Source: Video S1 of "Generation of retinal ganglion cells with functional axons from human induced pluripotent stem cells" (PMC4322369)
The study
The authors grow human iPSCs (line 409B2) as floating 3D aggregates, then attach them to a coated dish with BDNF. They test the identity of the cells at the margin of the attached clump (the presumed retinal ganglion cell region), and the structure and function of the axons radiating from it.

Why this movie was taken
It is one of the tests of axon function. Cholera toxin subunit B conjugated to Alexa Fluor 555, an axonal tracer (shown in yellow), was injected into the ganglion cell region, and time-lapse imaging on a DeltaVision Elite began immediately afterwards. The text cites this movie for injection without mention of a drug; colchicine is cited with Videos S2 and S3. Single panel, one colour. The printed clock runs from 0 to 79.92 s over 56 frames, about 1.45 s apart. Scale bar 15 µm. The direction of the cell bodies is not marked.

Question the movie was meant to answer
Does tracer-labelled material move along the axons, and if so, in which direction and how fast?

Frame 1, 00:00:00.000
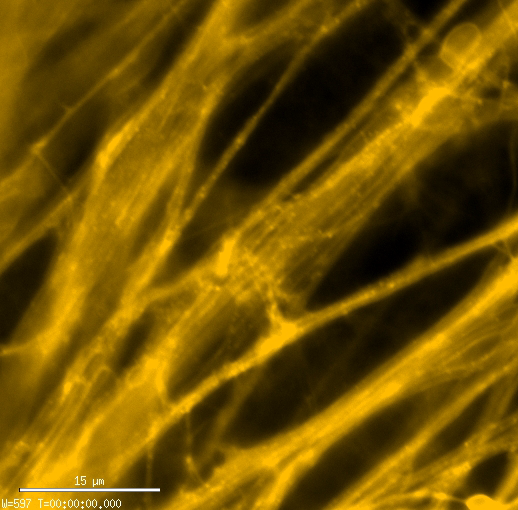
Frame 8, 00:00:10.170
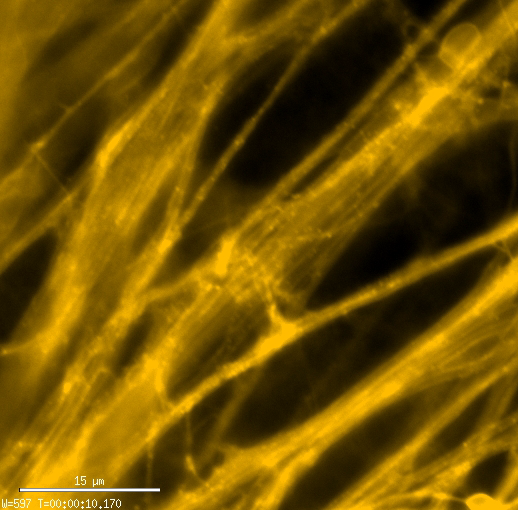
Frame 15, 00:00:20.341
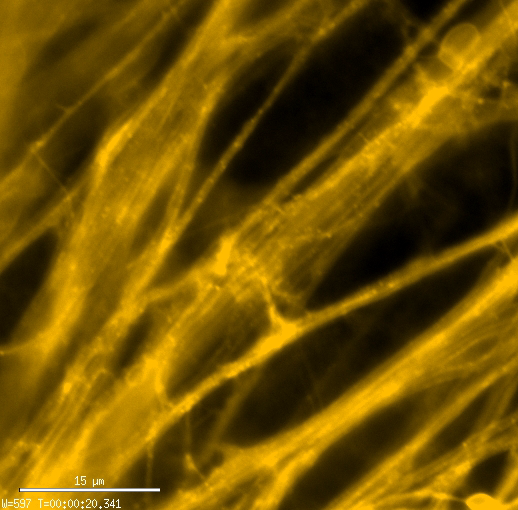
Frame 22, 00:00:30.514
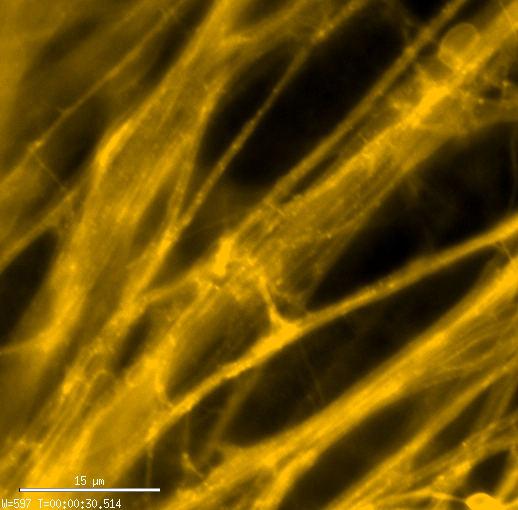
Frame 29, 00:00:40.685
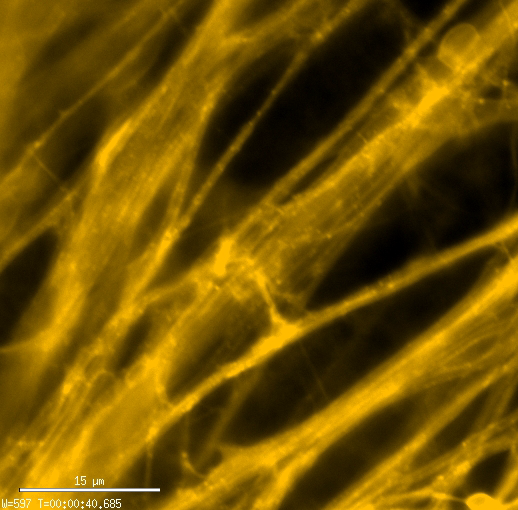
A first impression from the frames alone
A fine membrane mesh simplifies into one strand and an arch within tens of seconds. Seen: at the start the patch is a fine reticulated mesh and the arm has two prongs. By about 30 s the inner prong has moved about 0.75 µm and brightened while the outer fades; later a single strand runs into a bold arch with a dark opening beneath it near the bright bar. Inference: thin processes may zipper together and coarsen the network, which is fast for axon bundle remodelling. A growth cone or glial process crawling over the bundle, with filopodia merging, would look similar. Focus change could exaggerate it, but lateral displacement of the prong cannot be explained by focus alone.

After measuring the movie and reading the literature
Two membrane strands close a gap within seconds
In one movie of human stem-cell-derived retinal neurons, one dye-labelled strand lying across an axon bundle swung sideways into its neighbour and closed the gap between them within about 25 seconds, which may be ordinary sticking-together of thin cell processes, although true contact could not be tested.

Contact between the strands is not shown: there is no z-stack, cell marker, adhesion block or second example. What follows is one event, at one patch, in one movie.

Where a short arm from a triangular junction reaches the central axon bundle, a fine mesh of cholera-toxin-labelled membrane lies across the axons. The arm's inner prong swings about 0.85 µm to the left, pivoting on the junction, which hardly moves. It meets the next strand of the mesh. The dark gap between them, 36 grey levels deep at the start, shallows to nothing by frame 18, about 25 s, and stays closed to the end. The gap just above is gone by frame 12.

Much of the wider description needs narrowing. The two prongs do not merge: their spacing grows from 5 to 9 pixels. Half of the arch was bright from the start. General simplification of the mesh is only weakly supported: the patch loses 5 of 10 holes by frames 21-24, against 21 of 113 elsewhere, but for the deepest holes it is 1 of 2 against 5 of 28, and by the end new holes have appeared both inside (2) and outside (40) the patch.

Simple artefacts do not explain the convergence. Drift is under 0.7 pixel and bleaching about 3%. Slight focal drift is likely, and blurring the first frames does shallow the gap, but it dims the strand, while the real one brightens. Local shift plus blur fits this patch worse than all 97 controls at frames 21-24, though by the final frames one control fits equally badly. Sideways movement alone is not special.

Side-by-side joining of thin processes is the best reading, about 60%. Against it, the summed signal nearly doubles at one row, so label entered the row or the plane. A contracting growth cone or glial edge, or strands lining up at different depths, remain possible.

The paper cites this movie only for axonal transport. None of its eight main figures shows the mesh; Supplementary Figs S8-S9 were unavailable. Neither companion movie contains such a patch, so repetition cannot be tested.

The nearest work shows mouse olfactory axons zippering and collapsing loops at 0.3-2 µm/min, with lateral protrusions pulling on neighbours. The wall here moved at about 1.5-1.7 µm/min, so speed is unremarkable. What is left as new is one small example in a human culture, of modest interest.

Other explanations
1. Motile growth cone, glial or other cell edge contracting, filopodia merging: about 22%. For: reticulated texture lying across the axons, rising signal. Against: no advancing edge measured; node fixed. Needs actin/glial markers.
2. Strands at different depths slide into line without adhering: about 14%. For: widefield imaging, rising summed signal, apparent flow of 7-9 px elsewhere, holes lost elsewhere. Against: gaps stay closed to the end.
3. Focus or z-drift alone: about 3%. For: a faint crossing line gains contrast from 3.3 to 5.4; by the final frames one control window fits as badly as the patch (0.760 versus 0.759); blurring does shallow the gap. Against: overall sharpness flat (17.9, 17.4, 17.8), ridges converge and brighten.
4. Stage drift, bleaching, saturation, splicing: under 1%. Drift under 0.7 px, bleaching about 3%; row y=288 unsaturated throughout. Late brightness at y=275-280 is clipped and not used.

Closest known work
Nearest: PMC5478281 (opened in passages), Smit, Fouquet et al., eLife 2017. Same: axon shafts zipper, triangular loops collapse, networks coarsen; vertices move at 0.3-2 µm/min; thin lateral protrusions attach to and pull neighbouring axons. Different: mouse olfactory explants, much larger loops, minutes to hours. Left as new: only one micrometre-scale example on a human iPSC-derived bundle, with adhesion unproved.
PMC4699001 (opened): same system, 30 zippers, 0.2-1 µm/min spontaneous, 1-3 when induced.
PMC8843091 (opened in passages): retrograde zippering of a C. elegans neurite in vivo.
PMC3765352 (not opened; abstract): hippocampal growth-cone filopodia crawling over lines within minutes; bears on rival 1.

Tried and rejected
Tracking 695 control ridges was too noisy (95th percentile 8.8 px, trackers hop) and gives no valid control for displacement. Optical flow blended the strand with static surroundings (median 4.1 px) and found 7-9 px on another neurite, so displacement alone is not special. Ridge peak counts fell in control patches too (11.4 to 6.1 in one). Laplacian contrast barely changed (3.49 to 3.26). Window hole counts lacked matched controls; hole-by-hole counting showed turnover everywhere, so 'the mesh coarsens' was narrowed to one strand joining its neighbour. The first combined fit returned no output and was split into checks. Rejected: merging of the two prongs (they separate); exceptional speed; a wholly new arch.

